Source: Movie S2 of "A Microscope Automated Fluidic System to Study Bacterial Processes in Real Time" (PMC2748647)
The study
The authors build a flow chamber in which bacteria lie between a coverslip and a 0.5 mm agar pad. Injected solutions reach the cells by diffusion through the pad. They test the chamber on growth, stress response and surface motility.

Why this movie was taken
It illustrates the automated tracking used in the motility tests on Myxococcus xanthus, a rod-shaped bacterium that moves on surfaces. A reversal means that the leading pole becomes the lagging pole. Top: phase contrast, no fluorescent marker. Bottom: software output for one cell, with its outline and number (3) in green, its track as a line, and squares where the software scored a reversal. The caption gives a red track and blue squares, but the frames show a blue track and red squares. The strain, and whether a chemical was injected, are not stated for this movie. The caption gives one frame every 30 s and 21 min in total; the printed clock runs from 0.5 to 39 min. Scale bar 2 µm.

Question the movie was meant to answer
How does the tracked cell move over time, does it change direction, and does the software annotation match what is seen in phase contrast?

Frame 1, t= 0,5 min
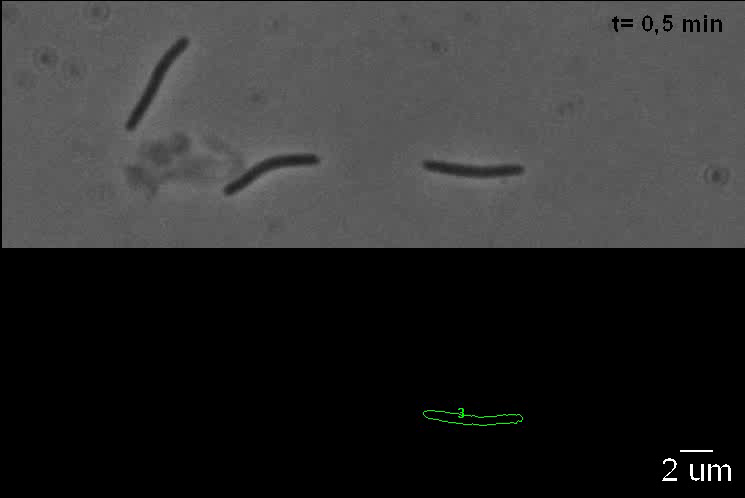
Three *Myxococcus xanthus* cells lie on the chamber surface, each a flexible rod about 6 µm long that glides without flagella. In other work, this species uses two engines. Type IV pili at the leading pole extend, attach and retract, mostly moving cells in groups. The Agl–Glt machinery moves lone cells by gripping the substrate at adhesion sites while motors in the envelope drive the cell forward. Polarity is set by the GTPase MglA at the leading pole and its inactivating partner MglB at the lagging pole. Signalling through the Frz pathway makes them swap poles, so the cell reverses without turning its body around, on average about every 10 min (PMC2230681).

The three cells are well separated here, so any gliding would probably rely on Agl–Glt, although the unstated strain leaves this open. Their gentle bends fit a flexible rod, and none shows an obvious division constriction. The software has outlined the isolated cell, number 3, and its contour matches the phase-dark body. It has no track or reversal mark yet, and its two poles look alike, so one frame cannot reveal which pole leads or whether the cell is moving. The coming frames will test its path, its reversals and the software's scoring.

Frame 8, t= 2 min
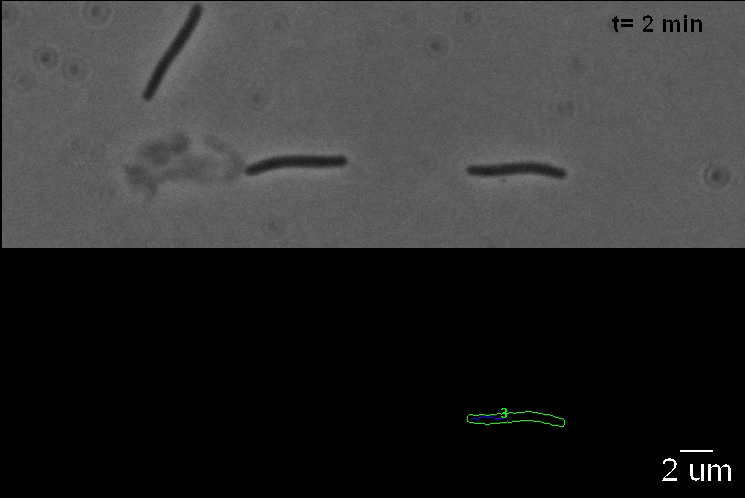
All three cells glide lengthwise in this interval, each led by one pole, though the middle cell has stopped again by its end. Cell 3 advances about 2.6 µm in 1.5 min, with the pole farther from the other cells leading at every step and no pause. That is roughly 1.8 µm/min, within the range reported for Agl–Glt gliding of single cells. Flow or drift is unlikely, because the nearby debris stays put and the upper cell travels about 2 µm along its own, oblique axis. With no neighbour touching cell 3, substrate-gripping adhesion sites probably provide the thrust, though the movie cannot exclude pili.

By 1.5 min, cell 3's leading end has bent to a new heading, showing that the flexible rod can steer without reversing. The middle cell glides about 1.7 µm by 1.5 min with the pole pointing away from the clump in front, and straightens as its rear follows; it then halts with its trailing pole at the clump's edge. Cell 3's constant leading pole suggests that MglA and MglB have not swapped ends. The software agrees: its track extends forward from about the cell's starting midpoint and carries no reversal square.

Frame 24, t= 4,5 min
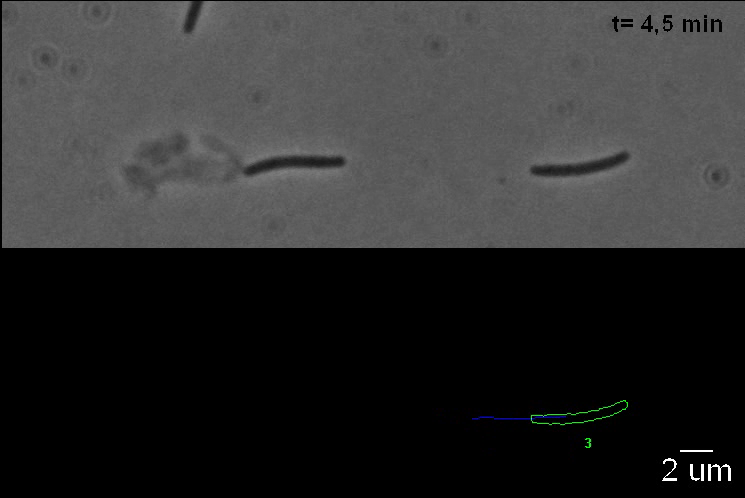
Cell 3 keeps the same leading pole and glides another 3.8 µm or so in 2.5 min, at a fairly even pace of about 1.5 µm/min. Such smooth progress, with no pauses longer than the 30 s sampling, fits continuous Agl–Glt thrust better than discrete pilus pulls, though it is not proof. The leading end swings from pointing slightly to one side, through straight, to the other side by 3 min. The curve then grows gentler and longer as the body advances into the new heading, so the cell is steering through its flexible front rather than swapping poles. A speck beside its body stays fixed and is left behind, confirming travel over the surface.

The upper cell is gliding out of view along its own axis at a similar speed, with only about a third of its body still showing. The middle cell keeps the position and bend it had reached by 2 min, so it is now stalled. Its trailing pole rests at the edge of the clump, so adhesion there could be holding it back, but a loss of thrust would look the same. The software correctly extends cell 3's track without scoring a reversal.

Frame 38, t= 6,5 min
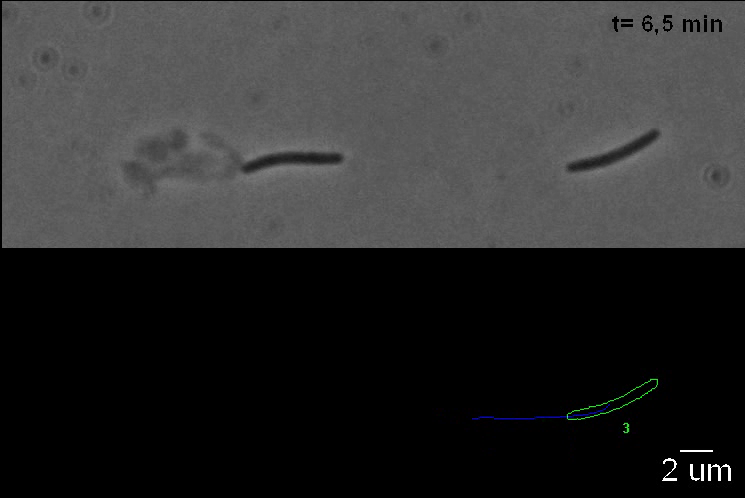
Cell 3 keeps its polarity but loses speed: it advances about 2.3 µm in 2 min, at roughly 1.5 µm/min up to 5.5 min and about half that afterwards. The slower steps still go forward, with the same pole leading, so this is reduced net thrust rather than a pole swap. Fewer or weaker Agl–Glt adhesion sites, or extra drag from the surface, could explain it; phase contrast cannot separate these.

The leading end turns further in the direction it took earlier, and the rear swings round to follow, so the rod is steering along a widening arc. The upper cell only now finishes leaving the field, still moving along its own axis, while the middle cell stays in place with its bend unchanged, which supports a stall. The slowdown in cell 3 therefore need not reflect a change shared by all the cells. The software's track begins to curve with the body and, correctly, scores no reversal.

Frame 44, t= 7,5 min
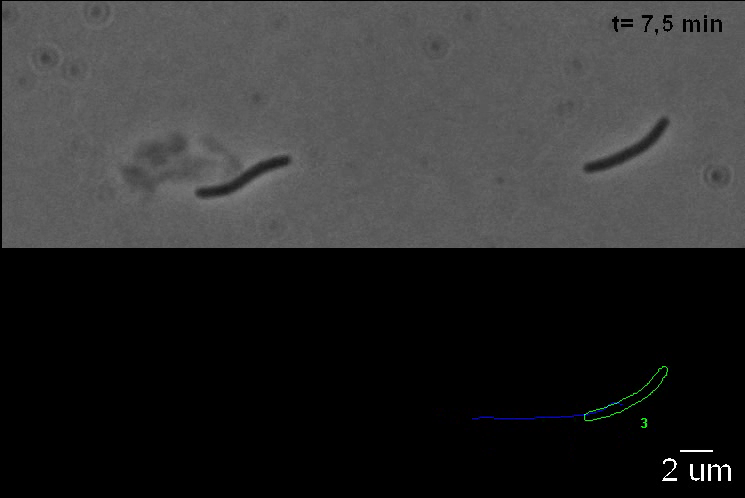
The middle cell ends its stall by reversing: its clump-side pole, which trailed during its short run before 1.5 min, now leads as it glides along the edge of the debris. It first shifts about 0.9 µm by 7 min while that pole bends away from the clump, then covers about 2.3 µm in the next 30 s. The body takes up an S-shape as it passes the clump, the rear following the path set by the front. The cell had stopped for about 5 min while heading away from the clump, so the debris did not block it from the front. Adhesion at its rear pole, or lost thrust, could have held it; MglA and MglB have probably swapped poles since, at an unknown moment during the stall. The burst, near 4.5 µm/min, could come from thrust meeting less resistance, from release of a stuck contact or from pilus retraction.

Cell 3 keeps its polarity and the slow pace of its last steps, about 1 µm/min, while its front bends more sharply in the same direction. The middle cell's acceleration argues against a slowdown affecting the whole chamber. The software correctly scores no reversal in cell 3.

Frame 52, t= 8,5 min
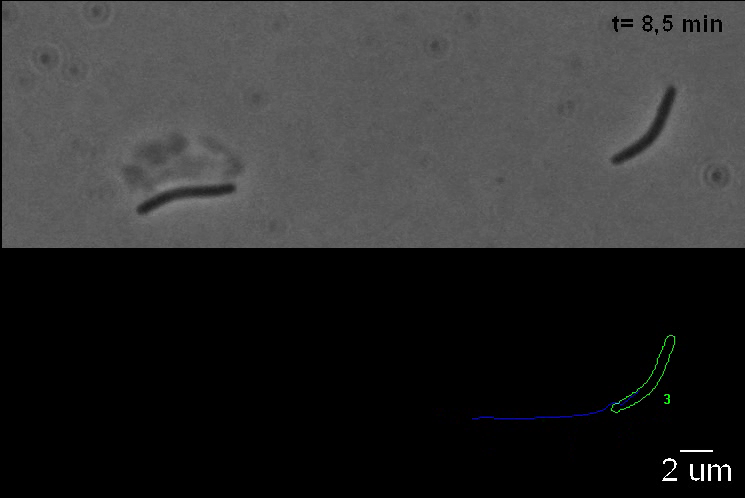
Cell 3 regains speed without swapping poles. Both its ends advance about 0.75 µm by 8 min and a further 1.0-1.3 µm by 8.5 min, so it is back at or slightly above its early pace. The slowdown was therefore reversible and did not lead into a reversal, which suits a temporary loss of adhesion-site grip or a patch of higher drag. Its front straightens onto the new, steeper heading, while the bend stays at about the same place on the surface and so shifts rearward along the body as the rod glides through it. The software follows this turn and correctly scores no reversal.

The middle cell keeps its leading pole and passes along the clump, covering about 2.4 µm and then 1.6 µm in successive 30 s steps. With the previous burst, this run totals roughly a body length, which weakens brief release of a stuck contact as its sole cause. Sustained gliding, or repeated pilus pulls, is more likely. By 8.5 min its front bends away from the clump.

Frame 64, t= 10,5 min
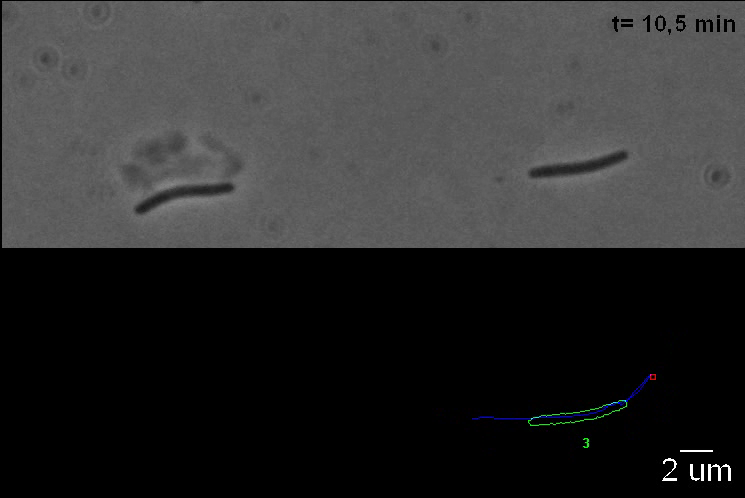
Cell 3 makes its first reversal, and its former rear pole now leads. It gains only about 0.2 µm by 9 min, nearly stopping, then glides back rear-first about 2 µm by 9.5 min and 1.5 µm in each of the next two steps. The body does not turn around, so MglA and MglB have probably swapped poles under Frz control, re-aiming the Agl-Glt machinery. The return, about 3.5 µm/min, is faster than the outward run, so thrust recovered promptly. The new leading pole retraces the old track about 5 µm beyond where the body lay, which would fit guidance by a deposited slime trail, known from other work.

The software scores the reversal at 9.5 min, correctly placing its square at the mid-body turning point.

The middle cell halts beside the clump, rocking no more than about 0.3 µm, so its burst has ended. A cell pole shows at the upper border at 10 min and has largely withdrawn by 10.5 min; its identity is uncertain.

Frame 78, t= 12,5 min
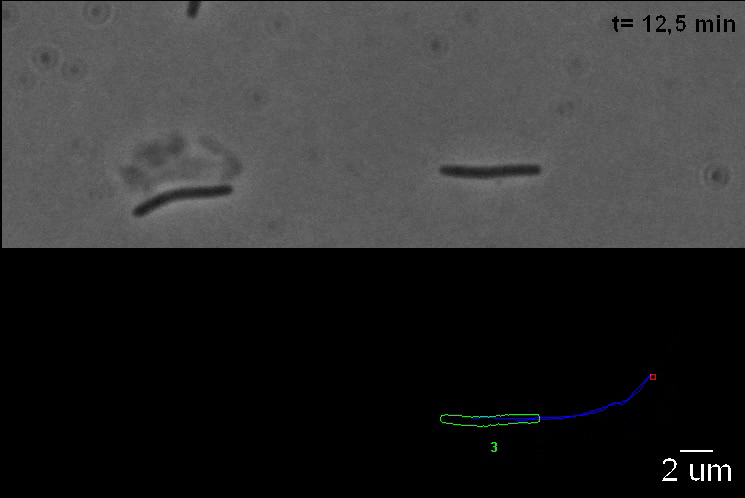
Cell 3 keeps its new polarity and glides on toward its starting place, so the pole swap was a lasting switch rather than a brief recoil. Its leading pole advances about 5.3 µm in 2 min without a pause. The steps dip to about 1.0 µm just after 10.5 min and climb back to about 1.5 µm per 30 s, so thrust varies while polarity holds. The rod straightens as it leaves the curve, and its return track nearly overlies the outward one. Its leading pole is still on ground the cell covered earlier, which keeps slime-trail guidance plausible, though no trail is visible. The software correctly adds no further reversal.

The middle cell stays beside the clump, shifting no more than about 0.2 µm, so cell 3's sustained gliding again argues against chamber-wide inhibition. A pole reappears at the upper border by 12 min, close to where one withdrew earlier, and protrudes slightly further by 12.5 min. It may be the same cell reversing back and forth, but its body is out of view.

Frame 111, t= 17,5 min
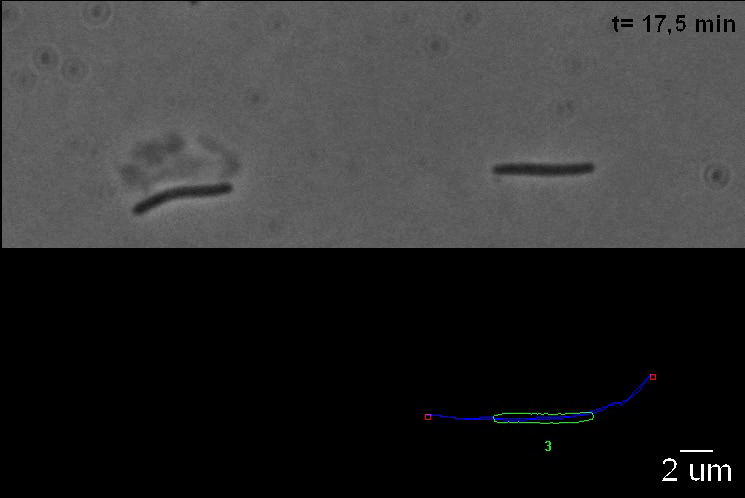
Cell 3 reverses a second time, so its original leading pole leads again. It glides about 3.9 µm between 12.5 and 14 min, with its front bending aside as it passes its starting place onto ground it had not covered in the movie. By 15 min it has backed up about 1.9 µm, and it then retraces its track at roughly 3 µm/min. This comes about 5 min after the first reversal, at the short end of the 5–15 min spread used to model wild-type cells (PMC2230681) and consistent with repeated Frz-driven MglA–MglB swaps. The software's square correctly sits at the 14 min mid-body position. Net progress drops to about 0.8 µm between 16.5 and 17.5 min, from either slowing or a brief back-step; no further reversal is scored.

The middle cell starts to shuttle along the clump. It creeps about 1.4 µm in the direction of its last run by 15 min, springs back by 15.5 min, overshoots its resting place by about 0.8 µm by 16 min, then swings to and fro by 0.5–1 µm until 17.5 min. Both ends move together each time. Elastic recoil could start the return, but the overshoot and repeats fit rapid reversals better. The pole at the upper border protrudes further, then withdraws almost entirely, supporting back-and-forth movement there.

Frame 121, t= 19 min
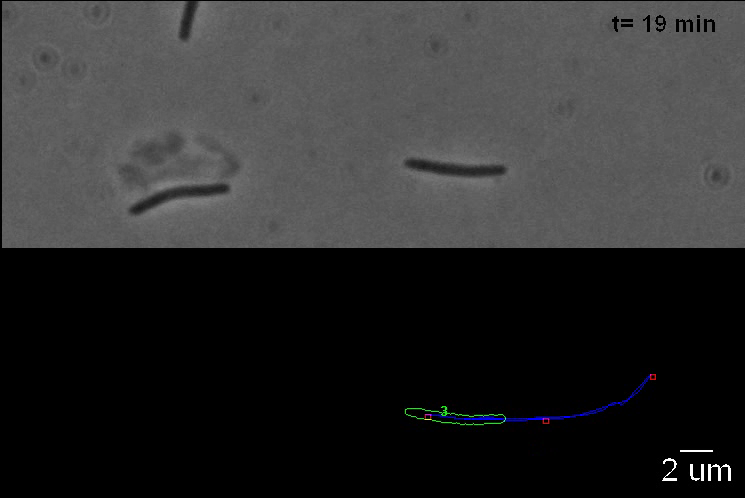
Cell 3 reverses a third time at about 17.5 min, and the pole that led its return toward the starting place leads again. It glides back about 2.6 µm by 18 min, then 1.3-1.5 µm in each of the next two steps. The software's square correctly sits at the 17.5 min mid-body position, which makes slowing before the turn a better explanation of the earlier small advance than a back-step. The cell also nearly stopped before its first reversal, so thrust may fall while MglA and MglB exchange poles, though adhesion sites cannot be seen here.

This forward run lasted about 3.5 min, against 5 min for the previous run, so the switch does not keep a fixed period. The front bends again as it re-enters its old curve, still on ground already covered, consistent with slime-trail guidance.

The middle cell shifts only about 0.2 µm. The pole at the upper border disappears by 18 min, then advances about 2.3 µm into view by 19 min, strengthening the case for back-and-forth gliding there.

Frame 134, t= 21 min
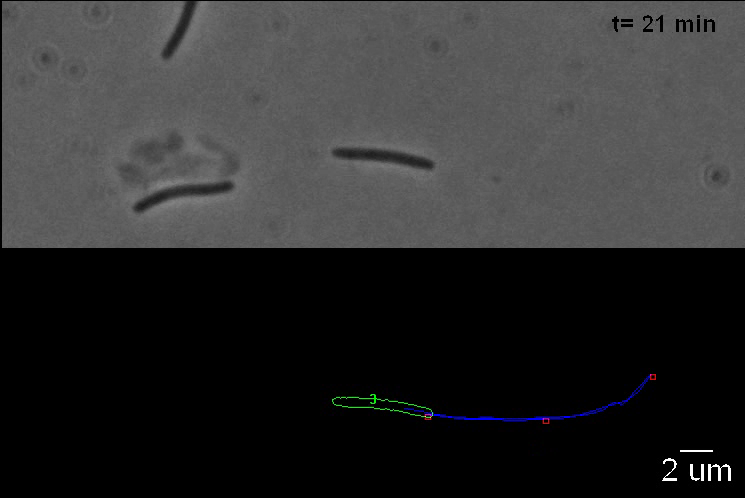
Cell 3 keeps the polarity set by its third reversal and glides past its earlier turning point, advancing about 4.5 µm in 2 min. Its leading pole moves 1.5 µm by 19.5 min, only about 0.8 µm in each of the next two steps, then 1.5 µm again. Slowing therefore does not by itself commit the cell to a pole swap; a temporary drop in net Agl-Glt thrust is enough to explain it. The slow phase begins about when the leading pole passes its estimated furthest reach at the second reversal. Losing a slime trail could contribute, but speed recovers on new ground, so a trail is not required. The front straightens, then bends to a shallower heading, again steering without reversing. The software correctly adds no square.

The upper-border cell advances about 1.7 µm by 20 min, its front bending, then stops without backing up. The middle cell creeps only about 0.3 µm along the clump, so the three cells still behave independently.

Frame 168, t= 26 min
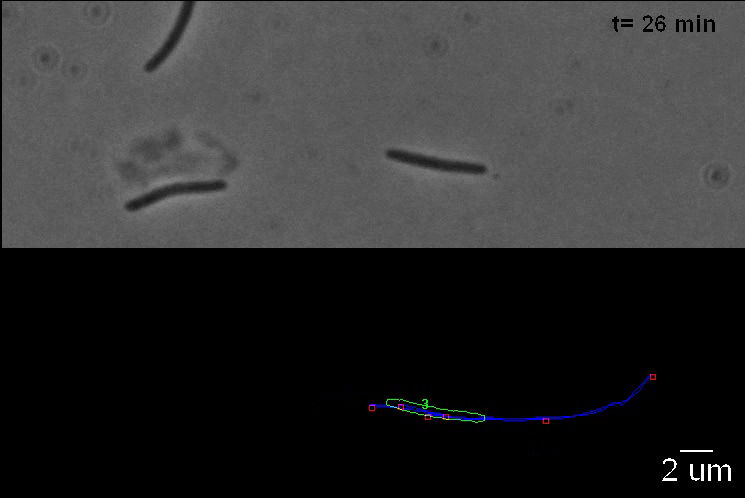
Cell 3 now reverses three times within 5 min, at about 22, 23.5 and 25 min. It inches on about 0.8 µm, then all but stops from 21.5 to 22 min while its front swings aside. From there it glides back about 4.5 µm, returns about 2.7 µm, then turns again and covers about 2.3 µm by 26 min. The rod is never turned end for end, so MglA and MglB have probably swapped poles each time; in other work, cells pause while MglA and MglB exchange ends (PMC6876712), which could be this standstill.

Runs shorten from about 4.5 min to 1.5 min, twice, so roughly 10 µm of gliding yields only about 3 µm net displacement. Speeds of 2–3 µm/min show that Agl–Glt thrust persists; what has changed is switching frequency. Stronger Frz signalling could do this, but so could chance variation, and any chemical injection is unstated. The three new squares correctly match the mid-body turning points.

The upper cell backs up about 2.3 µm by 23.5 min, then advances about 3.5 µm, best explained by reversal. It keeps advancing through cell 3's last turn, so their switching is not synchronized. The middle cell drifts about 0.7 µm along the clump by 23 min and moves back about 0.5 µm in the next 30 s.

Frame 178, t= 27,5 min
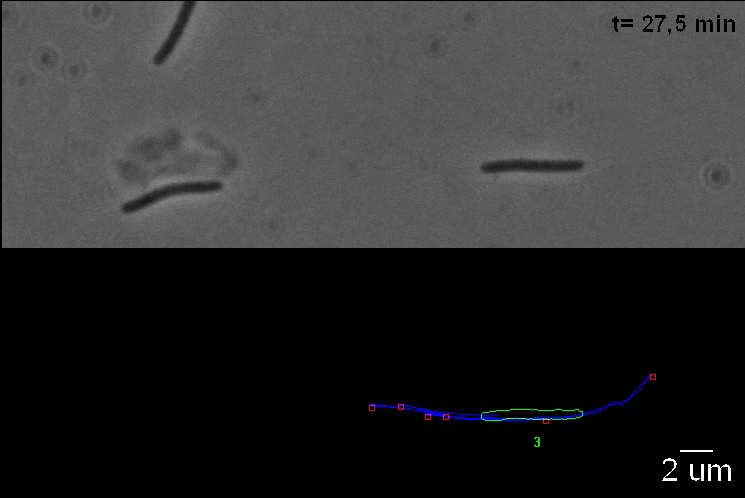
Cell 3 keeps the polarity set by its sixth reversal, so its original leading pole still leads and its burst of rapid switching has paused. The cell advances about 1.7, 2.2 and 2.0 µm in successive 30 s steps, near 4 µm/min, its fastest sustained gliding so far. The run has now lasted 2.5 min, longer than the previous two, so chance clustering of MglA–MglB swaps explains the burst at least as well as a lasting rise in Frz signalling. The rod straightens as its front steers out of the old bend. Its leading pole stays within about 0.1 µm of a line its body followed before, well under a cell width, so guidance by its own slime trail remains plausible here, though the trail is unseen. The software correctly adds no square.

The upper cell advances about 0.7 µm by 26.5 min, then backs up about 1.4 µm by 27.5 min, most simply a reversal that cell 3 does not share. The middle cell only rocks by about 0.3 µm, still making no lasting progress.

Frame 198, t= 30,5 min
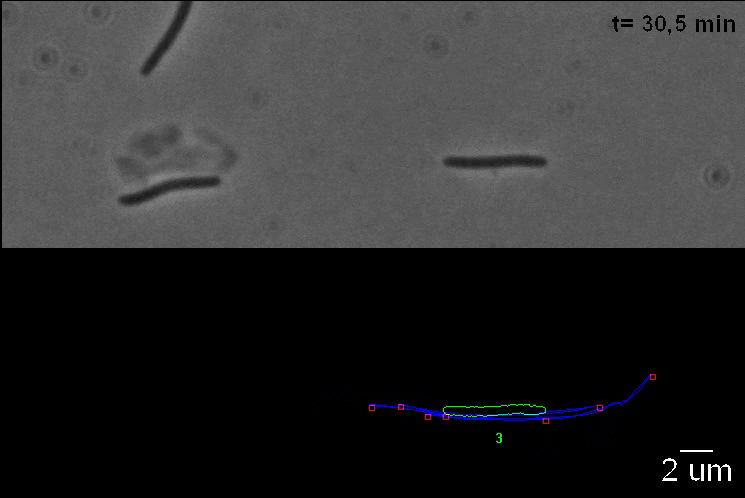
Cell 3 reverses a seventh time at about 29 min, so the pole that trailed throughout the last run now leads. Before turning it slows from about 1.7 to 1.0-1.4 µm per 30 s as its front bends into the old curve. It backs up only about 0.9 µm by 29.5 min, then covers 2.5 and 2.8 µm, above 5 µm/min and its fastest gliding yet. Agl–Glt thrust therefore recovers fully after the probable MglA–MglB swap.

The run lasted about 4 min, like the earlier ones, which supports chance clustering for the rapid switching. The turn comes nearly 4 µm short of the first turning point, so no fixed surface obstacle need trigger it. The software's square correctly marks the mid-body position.

The upper cell backs up about 2.3 µm, pauses, then advances about 3.4 µm by 30 min and stops, most simply another reversal. The middle cell shuttles about 0.8 µm out and back beside the clump: it is still active, but makes no lasting progress.

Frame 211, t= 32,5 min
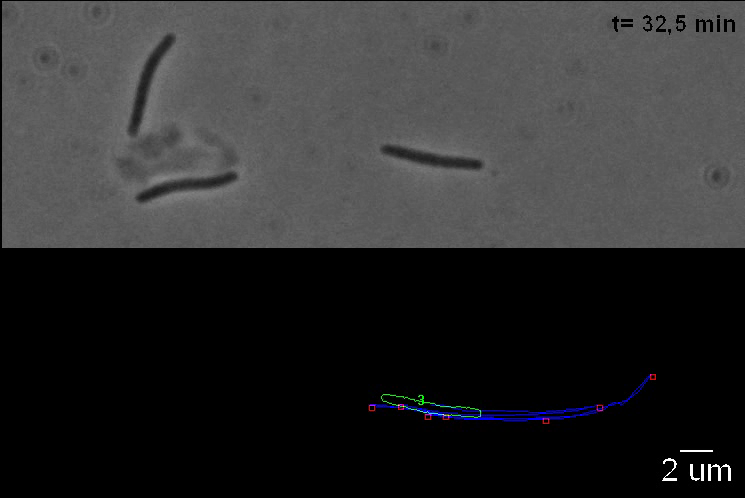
Cell 3 keeps the polarity set by its seventh reversal but loses its speed, advancing about 1.6, 1.5 and 0.7 µm in successive 30 s steps and then scarcely 0.1 µm. The fast run has thus become a stall within 1-1.5 min, probably through a fall in net Agl-Glt thrust or an increase in drag. Similar slowing has come both before reversals and within continued runs, so it does not show that MglA and MglB are swapping. The body first swings about 0.4 µm to one side of the lines it followed before, then closes to within about 0.2 µm of them as it slows. It therefore stalls largely on ground it has already covered, so lack of a slime trail is an unlikely cause. The software correctly adds no square.

The upper cell inches forward, pauses, then glides about 1.4 and 1.8-2 µm, bringing its whole 6 µm body into view and its leading pole to the clump. The middle cell creeps about 0.7 µm one way, then moves about 1.7 µm the other, most simply by reversing. Both speed up as cell 3 stops, so its stall is not chamber-wide.

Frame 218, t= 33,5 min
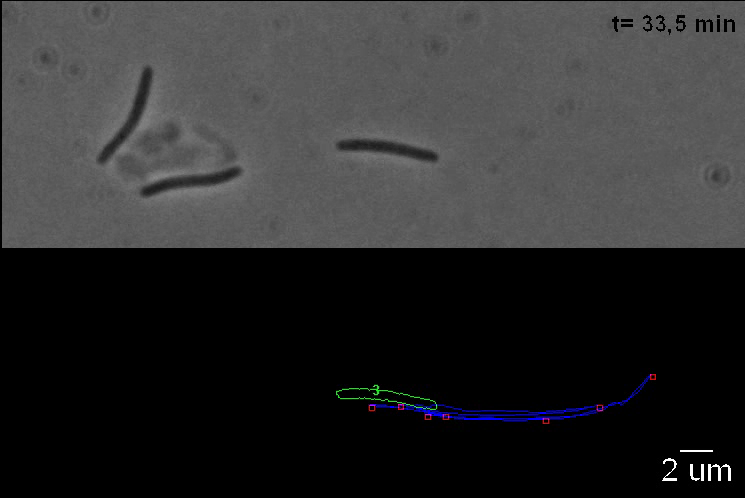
Cell 3 recovers from its stall without reversing. The pole that has led since the seventh reversal advances about 1.0 µm by 33 min and another 1.8 µm by 33.5 min, with the rear matching each step. The near-stop was therefore a temporary loss of net Agl–Glt thrust or a rise in drag, which again separates speed from the probable MglA–MglB pole swap. The front bends as the cell speeds up and steers off its old path: by 33.5 min the leading tip lies about 0.4 µm to one side, almost wholly on fresh ground, while part of the body still overlaps ground covered before. Fast gliding goes on there, so a trail under the leading pole looks unnecessary. The software correctly adds no square.

The upper cell reaches the clump and keeps going: its leading pole bends aside and it advances about 1.7 µm, then 0.9 µm, along the clump's edge. The flexible rod thus steers around an obstacle without swapping poles, and contact may explain the slowing. The middle cell shifts about 0.5 µm by 33 min and then hardly moves, so its latest run has largely ended as cell 3's resumes.

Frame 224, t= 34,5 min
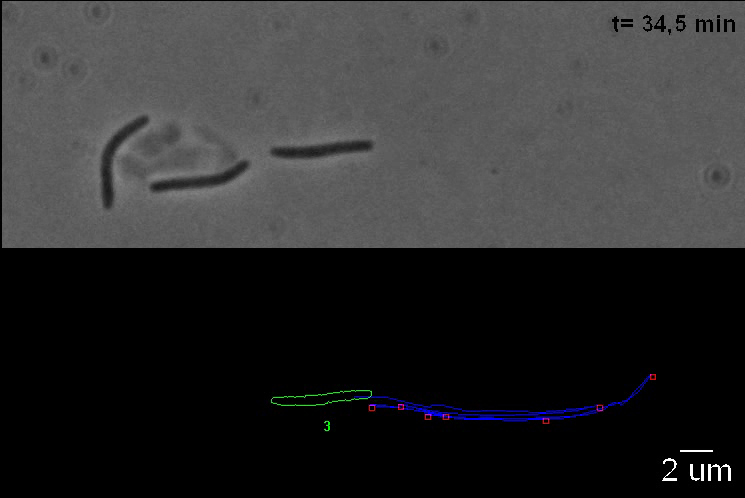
Cell 3 sustains its recovery and glides onto new ground without swapping poles. Both ends advance about 2 µm in each 30 s step, near 4 µm/min, so Agl–Glt thrust is probably strong and steady again. The leading pole ends roughly 3 µm past its furthest earlier reach, at the fourth reversal, showing that its own slime trail is not needed for fast gliding. At about 5.5 min, stall included, this run already outlasts every run between two scored reversals. The front bends, then straightens as the body follows, about 1.6 µm short of the middle cell; no contact has occurred. The software correctly adds no square.

The upper cell advances about 1.8 µm, then 1.0 µm, along the clump, bending sharply around it. Its rear swings toward the clump rather than strictly following the front, perhaps because elastic tension or adhesion there pulls the rod sideways. The middle cell creeps about 0.6 µm, its front bending past the clump toward cell 3's path.

